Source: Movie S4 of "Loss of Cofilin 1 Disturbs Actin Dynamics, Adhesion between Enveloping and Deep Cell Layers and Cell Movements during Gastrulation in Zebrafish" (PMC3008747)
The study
The authors inject zebrafish embryos with antisense morpholinos that block translation of cofilin 1 (cfl1), an actin-binding protein involved in actin filament turnover, and test what it does in cell movements during gastrulation.

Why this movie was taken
It is one of a set comparing involuting cells in embryos injected with a control morpholino or a cfl1 morpholino. This one is a wild-type embryo injected with cfl1 tMO1 (dose not stated for this movie). Lateral (mesendodermal) cells are viewed from the side in a live embryo mounted in agarose, at about 75-90% epiboly. Imaging is DIC with a 40X water-immersion objective; there is no fluorescent marker, and grey levels show only optical contrast. Single panel, animal pole at the top. The recording is stated to last 15 min; the methods give 15-s intervals, but the file has more distinct frames than that implies, so the frame interval is uncertain. No scale bar or clock.

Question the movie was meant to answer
What do the shape, surface protrusions and movement of lateral cells look like over time in a cfl1 morpholino-injected embryo?

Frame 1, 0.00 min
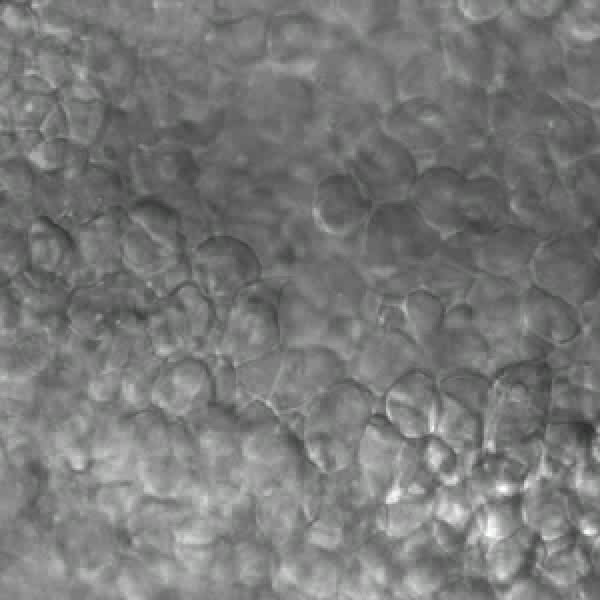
These are lateral mesendodermal cells of a zebrafish gastrula, which have turned inward at the blastoderm margin and occupy the space between the overlying epiblast and the yolk cell. Normally such cells crawl away from the margin toward the animal pole, then increasingly converge toward the dorsal side, using actin-driven lamellipodia and filopodia, and often pressure-driven blebs, while adhering to neighbours. Cofilin 1 severs and disassembles older actin filaments, recycling monomers and keeping the cortex pliable. With its translation blocked, filaments could persist and the cortex could become stiffer, more contractile or less well attached to the membrane; the movie tests what that does to shape, protrusion and movement.

At the start, many cells have smooth, convex, rounded or oval outlines, and few show an obvious extended leading process. They crowd together toward the margin, whereas toward the animal pole a patch with few sharp outlines may be open space or simply tissue out of focus. Small round domes sit against larger cells in the enlarged region; these may be blebs, but could equally be small cells or cells partly out of the focal plane. Only growth and retraction over time can distinguish them, and one frame cannot show whether the rounding is due to cofilin loss.

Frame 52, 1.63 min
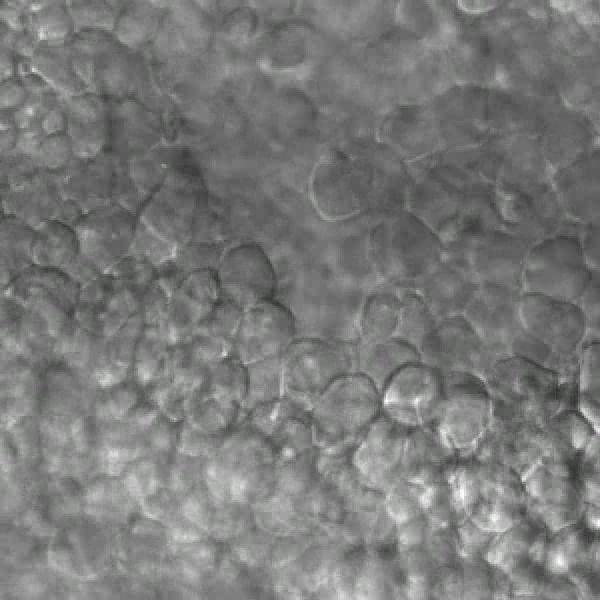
The mesendodermal cells are far from static: they change outline and jostle one another within two minutes, without visibly extending broad lamellipodia. Near the crowded marginal side, an elongated cell and a wedge-shaped neighbour both become rounder, and the latter gains a smooth convex edge. A strongly tensioned cortex, or looser contact with neighbours, could produce this; persistent actin filaments after cofilin loss are a plausible cause, but changing overlap between cells could contribute.

Cells bordering the apparent gap shift sideways by roughly a third to half of a cell diameter, while several cells across it barely move, so this is relative movement, not just whole-embryo drift. It shows little progress toward the animal pole, though the interval is short.

One small, round profile beside the gap enlarges over successive frames and has not retracted. That could be a growing bleb, but a cell moving into focus fits equally well. Cofilin loss therefore has not abolished shape change; whether it weakens directed migration remains open.

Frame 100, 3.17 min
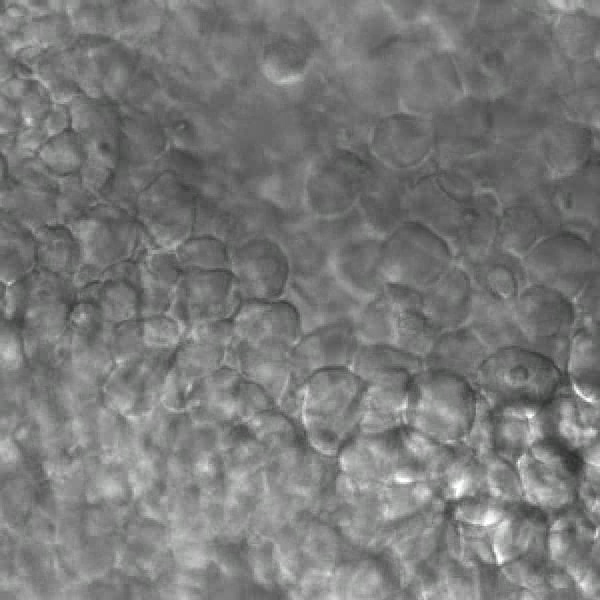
The mesendodermal cells keep deforming against one another but gain little ground toward the animal pole; the crowded marginal group mostly slides sideways, by about a tenth of a cell diameter. Of two adjoining rounded cells near the margin, one swells into a broad, smooth profile by 2.40 min; their shared boundary is then straighter, and the other cell looks squeezed between its neighbours. Straight contacts also appear among cells bordering the gap, suggesting the cells still adhere and press together. Their cortex therefore remains deformable despite the cofilin morpholino.

Two small domes beside the gap lose definition between about 1.9 and 2.4 min but are outlined again in the same place by 2.60 min, so they are more likely cells passing out of and into focus than retracting blebs. The small rings now seen within a few cells could be vesicles or nuclear structures.

The faint cells across the gap drift about a tenth of a diameter toward the margin. They probably belong to another layer, such as the overlying epiblast. No broad, stable leading lamellipodium is evident.

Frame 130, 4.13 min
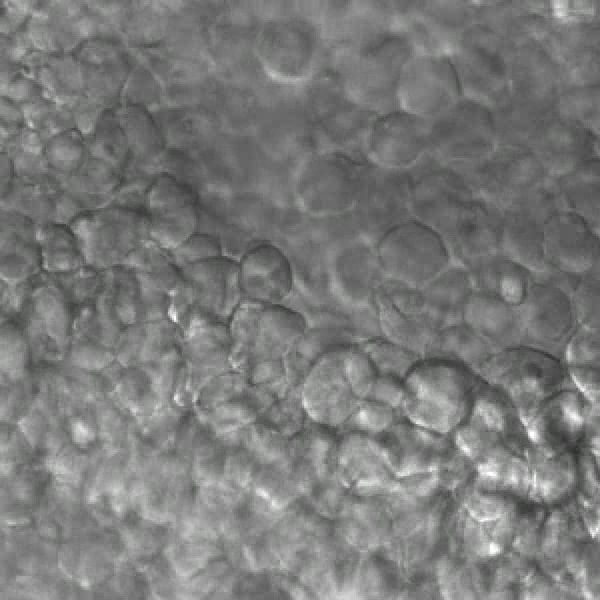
The crowded mesendodermal cells begin to shift together toward the animal pole, most of them by about a tenth of a cell diameter since 3.17 min, without a visible lamellipodium. Small forward steps by many cells, or a push from cells behind, could produce this.

Where one cell was squeezed between two large rounded neighbours near the margin, three smooth domes are distinct by 4.13 min. The most marginal is already a closed oval by about 3.3-3.6 min; the other two sharpen by about 3.9 min. They could be blebs, with cytoplasm pushed out where a contractile cortex tears or loosens from the membrane, and persistent actin after cofilin loss might promote that. Their closed outlines and the shifting focus fit small or overlapping cells equally well, and none is yet seen to retract.

On the marginal side of the gap, one cell rounds up and its flattened contact with a neighbour becomes less evident, while the cell below it broadens. Large cells across the gap do not join the advance; if they lie in another layer, their stillness says nothing about mesendodermal migration. The ring inside one marginal cell fades and returns in the same place, favouring an internal structure briefly out of focus over a bleb.

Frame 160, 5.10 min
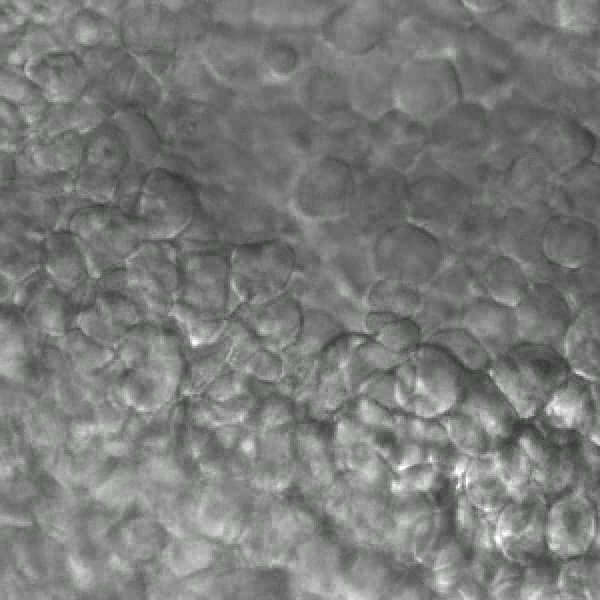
The mesendodermal cells keep bulging and rounding while the crowded marginal group creeps toward the animal pole, by about another tenth of a cell diameter. Of the three domes between the two large rounded cells, the most marginal keeps its outline through 5.10 min. The most animalward broadens until only an arc across one large cell marks it, by about 4.8 min, as the edge of an overlapping cell would. The middle one is then partly hidden where a bright crescent forms along the other large cell. None shrinks back into a parent cell, so small, overlapping cells now explain the domes better than cycling blebs.

Meanwhile, on the gap-facing side, a small round profile appears at about 4.5 min and is joined by a larger smooth oval by 5.10 min, possibly a new bleb, although a cell coming into focus would look the same.

A dome-shaped cell nearby tapers steadily to a point toward the margin, probably pulled by an adhesive contact or squeezed by neighbours. The oval cell bordering the gap broadens and becomes angular against its neighbour. The large cells across the gap stay nearly in place, drifting slightly toward the margin if anything.

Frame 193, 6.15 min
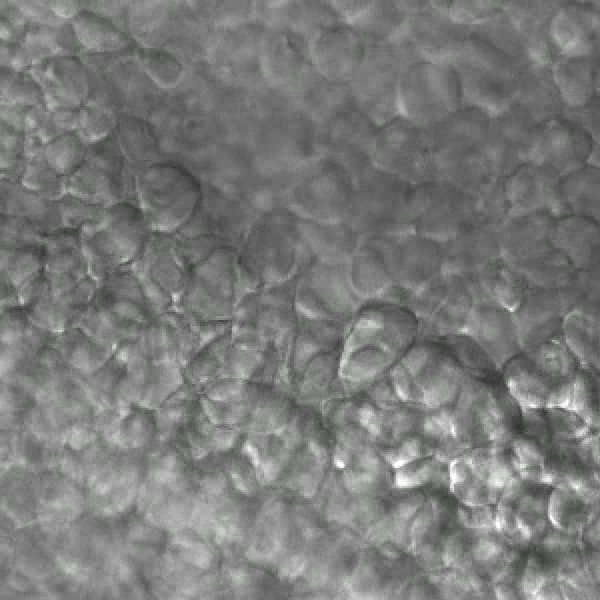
The mesendodermal cells keep remodelling, and the clearest change is at the gap border. The oval lobe I called a possible new bleb merges with the small profile beside it by about 5.3 min. It then widens into a smooth dome and by 6.15 min forms part of an egg-shaped profile about as large as a cell, enclosing an oval at its marginal end. A bleb can expand this fast, but this profile has not retracted, so a cell or overlapping pair coming into focus is now more likely. Its animal edge ends nearly half a cell diameter farther animalward.

The neighbour that had tapered toward the margin loses its point between about 5.3 and 5.6 min and becomes broad and blunt, as if an adhesive contact or squeeze had released and cortical tension had rounded it up. Another gap-border cell also rounds up.

The crowded marginal cells edge animalward unevenly, so movement persists despite the morpholino. The cells across the gap instead drift toward the margin by almost a tenth of a diameter, which supports their lying in another layer, probably the epiblast. No broad lamellipodium is evident.

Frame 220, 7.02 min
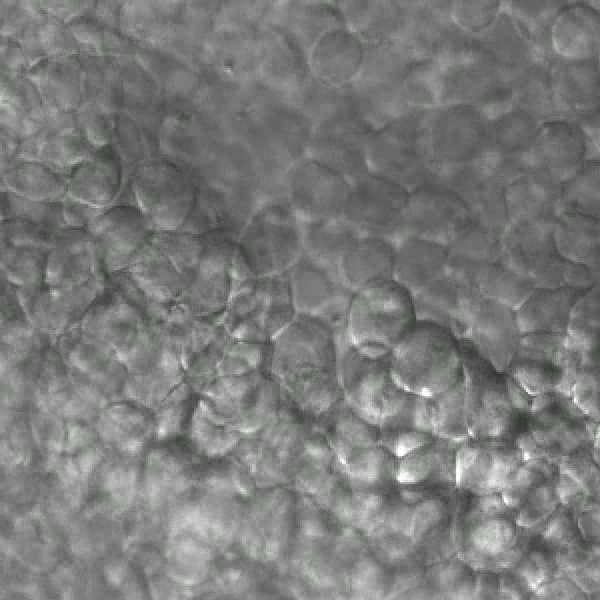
The mesendodermal cells at the gap border are rounding up and edging animalward. The egg-shaped profile resolves into a rounded cell overlapping its marginal neighbour: the oval at its marginal end flattens into a lens by about 6.6 min and is only a thin cap by 7.02 min. A shrinking overlap explains this better than a retracting bleb, so I would withdraw the bleb reading of that lobe. The cell probably pulls in as cortical tension outweighs contact with its neighbour, although a focus shift could contribute.

The adjoining cell becomes nearly spherical, and the cell beside it lengthens along the border, perhaps squeezed by it. The two rounded cells gain roughly a third of a diameter animalward without a visible lamellipodium, so pushing or rounding could account for the displacement as well as crawling.

Closely packed cells now sharpen within part of what I called the gap, so it was at least partly out-of-focus tissue; a round cell farther animalward stays in place.

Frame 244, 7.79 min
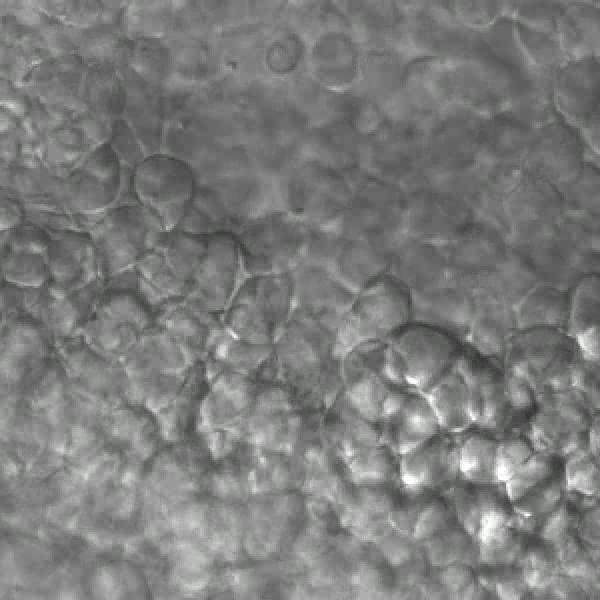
The mesendodermal cells keep changing shape and sliding over one another, but the animalward advance seen earlier has largely stalled. Of the two rounded cells at the border, one loses its thin marginal cap between 7.28 and 7.40 min, leaving its edge against a neighbour beneath. This supports the overlap explanation. It then narrows and blurs toward the margin, while the other hardly moves.

Farther along the border, an oval cell becomes a teardrop: its body rounds, while its marginal end narrows to a point that stays nearly in place. Cortical tension acting against a lasting adhesion could produce this. From its opposite, animal side, a thin straight process about two-thirds of a cell diameter long stands out from about 7.2 min and stays attached, beside a slanting line that reaches toward a neighbour. These look like filopodia, the clearest protrusions so far, although edges of cells at another depth are not excluded.

Near the margin, one cell expands into a large oval by 7.40 min and persists, unlike a cycling bleb. A broad profile beside it resolves into two rounded parts, probably separate cells, though cleavage is not excluded. Cells across the former gap blur together, indicating a focal shift.

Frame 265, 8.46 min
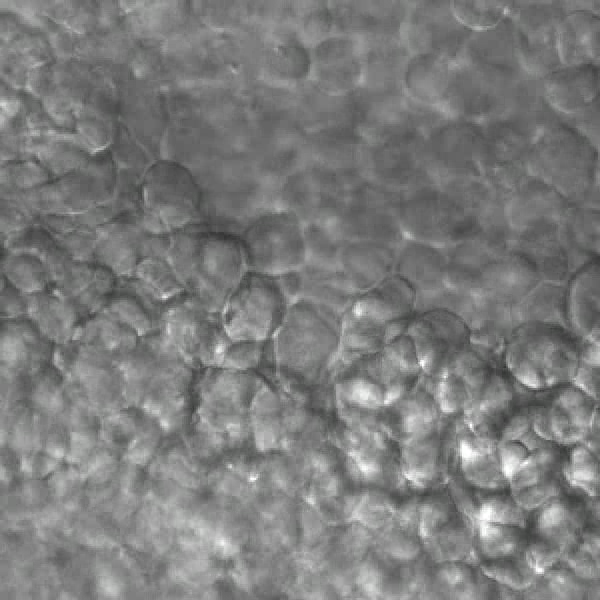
The mesendodermal cells along the former gap border let go of their tapered shapes and round up. The teardrop cell keeps its marginal point until about 8.0 min, then loses it and is a blunt oval by 8.46 min, with its body still almost in place. An adhesion or squeeze has probably given way, letting cortical tension round the cell; because the body does not advance, this weakens the idea of a migrating cell's tethered rear. The thin process on its animal side persists throughout, so if it is a filopodium it is stable but has not yet drawn the cell forward. Farther along the border, a cell that lengthens until about 8.3 min is compact and rounded by 8.46 min.

In the crowded marginal group, a thin smooth cap appears on the animal side of a large rounded cell at about 8.0 min and broadens into a dome. It could be a bleb, but it has not retracted, and an overlapping cell is equally plausible. A nearby dome-shaped cell becomes a full oval.

The marginal group resumes its slow animalward creep, by just under a tenth of a cell diameter. Some outlines sharpen with a focus shift, and broad lamellipodia remain absent.

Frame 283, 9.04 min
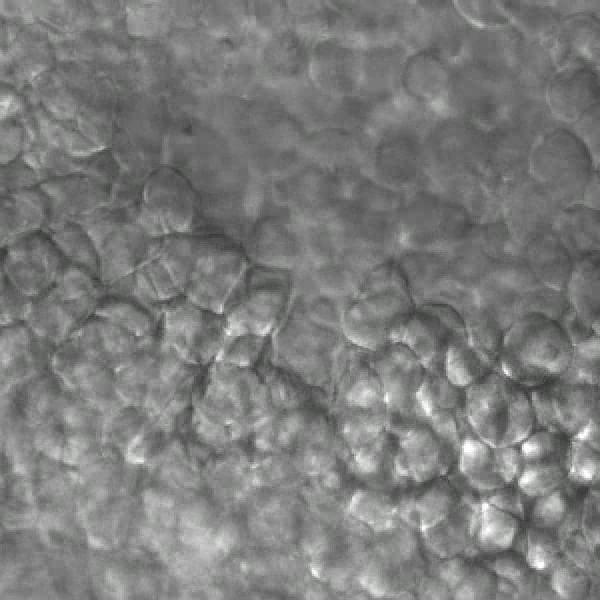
The mesendodermal cells along the former gap border are pulled or pressed back into contact. Two that had been rounded become angular, with straighter shared edges, from about 8.65 min, so the recent rounding was reversible, not a steady loss of adhesion. One also shows a thin, smooth, flat-looking region on its animal side that ends in a sharp corner and lasts through 9.04 min. It resembles a short sheet-like protrusion, less than half a cell diameter deep; the edge of an overlapping cell held between adhesive contacts could look alike, and the cell gains little ground. The thin process on the former teardrop cell is still present.

In the crowded marginal group, an irregular profile tapers toward the margin at about 8.65 min, then widens into a large round outline crossed by a straight boundary by 8.94 min. Two tightly apposed or overlapping cells fit best; no furrow is seen forming, so division is unproven. Beside it, a small dome shrinks to a wedge by about 8.85 min, as a retracting bleb might, though squeezing or changing overlap is equally plausible. Another cell narrows from round to teardrop after 8.85 min. Most of the group still moves animalward by about a tenth of a diameter, although one large neighbour holds position.

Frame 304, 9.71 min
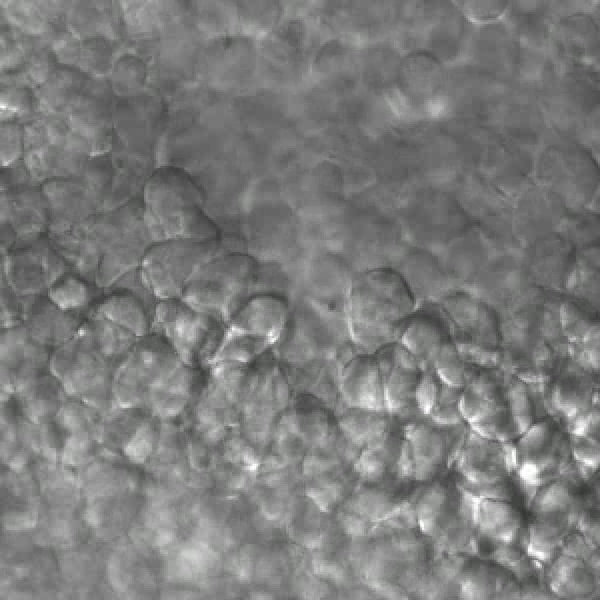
The mesendodermal cells along the former gap border give up their angular shapes again. The flat-looking extension on one cell is no longer distinct by about 9.1 min, while the cell body keeps a sharp corner until about 9.5 min; by 9.62 min it is a smooth oval still drawn out toward the margin. Its neighbours also become convex. The extension either withdrew or was an overlapping edge, and the corner was probably an adhesive attachment or squeezed edge that yielded to cortical tension, although the abrupt change coincides with a focus shift. Across from them, a cell and the cap on its animal side become one large oval by 9.62 min, through changing overlap or rounding.

In the crowded marginal group, the large round profile keeps its straight internal boundary without visible furrowing, supporting two pressed or overlapping cells over active division. A paired profile beside it loses its dividing edge and reads as one rounded cell, probably because one cell now covers the other. The large ring-bearing cell fades out of focus, so its loss is not migration. Around these changes the marginal group again shifts slightly animalward, by under a tenth of a cell diameter, so remodelling and slow advance proceed together.

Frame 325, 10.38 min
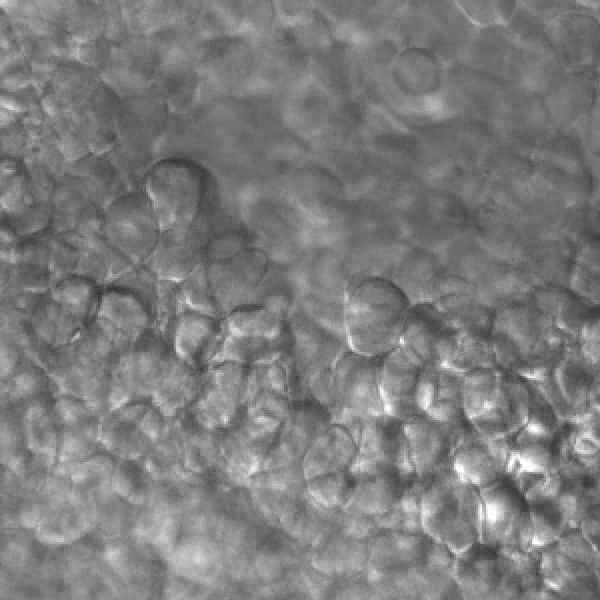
The mesendodermal cells along the former gap border round up again, and the most animalward one starts to advance. It loses its drawn-out marginal side between about 10.06 and 10.16 min, becomes a smooth, round-headed cell and gains about a sixth of a cell diameter toward the animal pole, with no lamellipodium visible ahead of it. The broad cell opposite passes through a dome overlapping another outline and is nearly spherical by 10.38 min. Cortical tension overcoming weak contacts could do this, but neighbours blur as focus shifts. A third border cell does the reverse, its rounded animal side flattening after 10.16 min, perhaps through renewed contact or compression.

In the crowded marginal group, one cell compacts into a small sphere by about 10.16 min. Marginal to it, two cells meet along a long straight contact, one tapering toward the margin, so adhesion and pressing persist. Nearer the border, an oval cell appears with a small cap on its marginal side; this may be a bleb or an overlapping cell, as its growth is not clearly resolved. The marginal group moves only slightly animalward, while the round cell farther animalward stays put.

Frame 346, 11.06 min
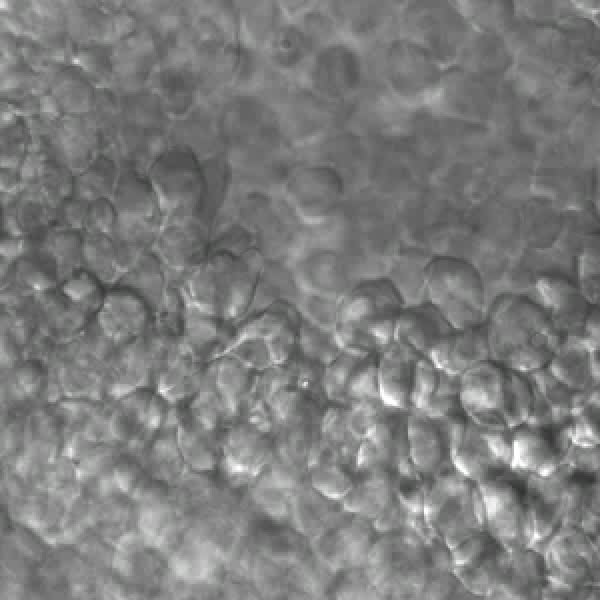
The mesendodermal cells keep exchanging rounded for angular shapes, and a lobe I thought might be a bleb now looks more like a separate cell. The oval cell bearing a marginal cap keeps its outline until about 10.83 min, then breaks up into several small round profiles, while the cap remains as a compact oval. A bleb should not outlast its parent cell's outline, so overlapping cells fit better. The small profiles could be blebs or cells at another depth.

The nearly spherical border cell becomes irregular from about 10.8 min, probably through pressing or overlap by neighbours. Across from it, a blocky cell elongates after 10.83 min, with a rounded animal-side head and a thin point toward the margin. Cortical contraction against a remaining adhesion could produce this; its head advances slightly.

Large round cells sharpen abruptly at the border by 10.96 min, consistent with a focal shift rather than arrival by crawling. The round-headed cell, by contrast, advances steadily by about a fifth of a diameter. A smooth grey wedge appears along its flank, either a neighbour at another depth or, less likely, a flattened protrusion; no lamellipodium leads its front. The crowded marginal group also keeps creeping animalward.

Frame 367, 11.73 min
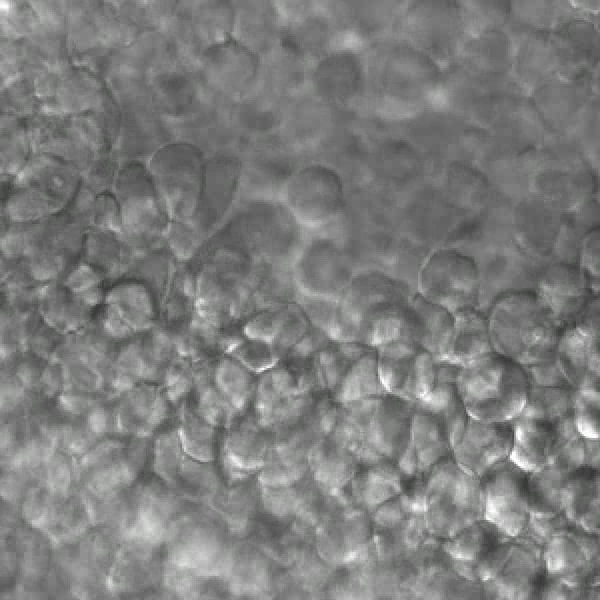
The mesendodermal cells keep rounding up while the crowded group and the border cells beside it shift animalward together, by about a tenth of a cell diameter. In the crowded group, an oval cell partly covering a crescent-shaped neighbour gives way to one circular outline by about 11.4 min, which then persists as a near-sphere. Changing overlap, with cortical tension rounding the upper cell, explains this best. Mitotic rounding is possible, but no chromosomes or furrow are visible.

At the former gap border, the cell with a thin marginal point stays elongated until about 11.6 min and is compact by 11.73 min. Its marginal side withdraws more than its head advances, so this looks like release of an attachment or squeeze, with little net migration by that cell.

The cluster of small round profiles becomes indistinct from about 11.4 min, and broader cells occupy its place. Retracting blebs could do this, but a focal shift is as likely: rounded cells also sharpen in the former gap without arriving by crawling. The round-headed cell pauses, barely advancing, and no broad lamellipodium is evident, so the shared movement of its neighbours may come from small protrusions out of view or from pushing.

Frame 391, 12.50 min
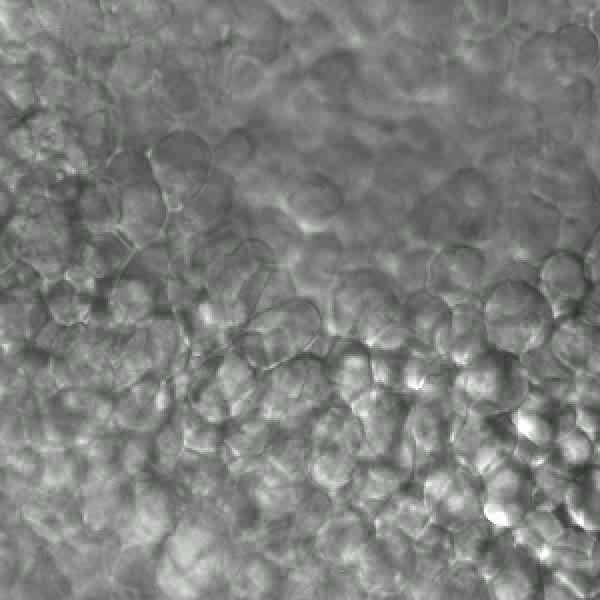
The mesendodermal cells at the former gap border make modest animalward progress while those in the crowded marginal group pause. The round-headed border cell is now an egg shape that keeps its marginal taper, with a straight edge against its neighbour running down to that narrow end. By 12.50 min the taper is blunter and the head is a broad dome about a fifth of a cell diameter farther animalward. A contractile cortex pulling a body forward from a lasting contact would fit; no lamellipodium is seen to lead it.

In the crowded marginal group, the near-sphere stays circular until about 12.1 min, then resolves into a round profile partly overlapping a smooth crescent. This favours changing overlap over mitotic rounding, though the crescent could be a broad bleb. Marginal to it, an oval cell acquires a waist from about 12.1 min and looks two-lobed by 12.50 min; that could be early cleavage, but two overlapping cells fit equally well.

Nearer the border, small overlapping outlines give way to one long oval cell after 12.2 min. Several outlines blur or sharpen together, so focus contributes.

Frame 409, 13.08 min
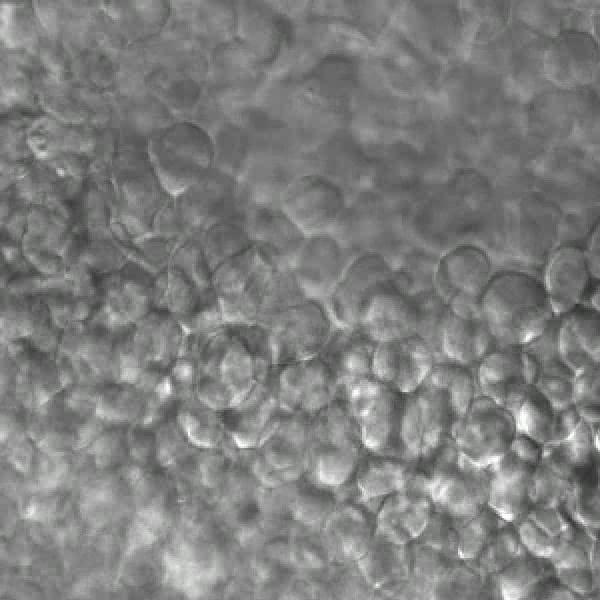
The leading mesendodermal cell at the former gap border brings its rear forward. Its egg shape becomes a teardrop by about 12.8 min, and by 13.08 min its marginal point has moved about a quarter of a cell diameter animalward while its head gains roughly half as much. The cell therefore shortens as it advances, as expected if a rear contact slips or releases under cortical contraction, again without a visible lamellipodium.

In the crowded marginal group, the near-sphere's broad crescent loses definition, and by 12.88 min a compact round cell with only a narrow lens at its side occupies that place. A shrinking overlap fits best, though a retracting bleb is possible. The two-lobed cell loses its waist after 12.88 min and becomes a single tapered profile, so I would drop the early-cleavage reading. A small sphere appears between neighbours by 12.98 min; it may be a bleb, or a small cell coming into focus.

Nearer the border, nested rounded outlines sharpen, probably stacked cells, and the border cells as a group shift slightly animalward. Focus is shifting, and the round cell farther animalward drifts, if anything, slightly toward the margin.

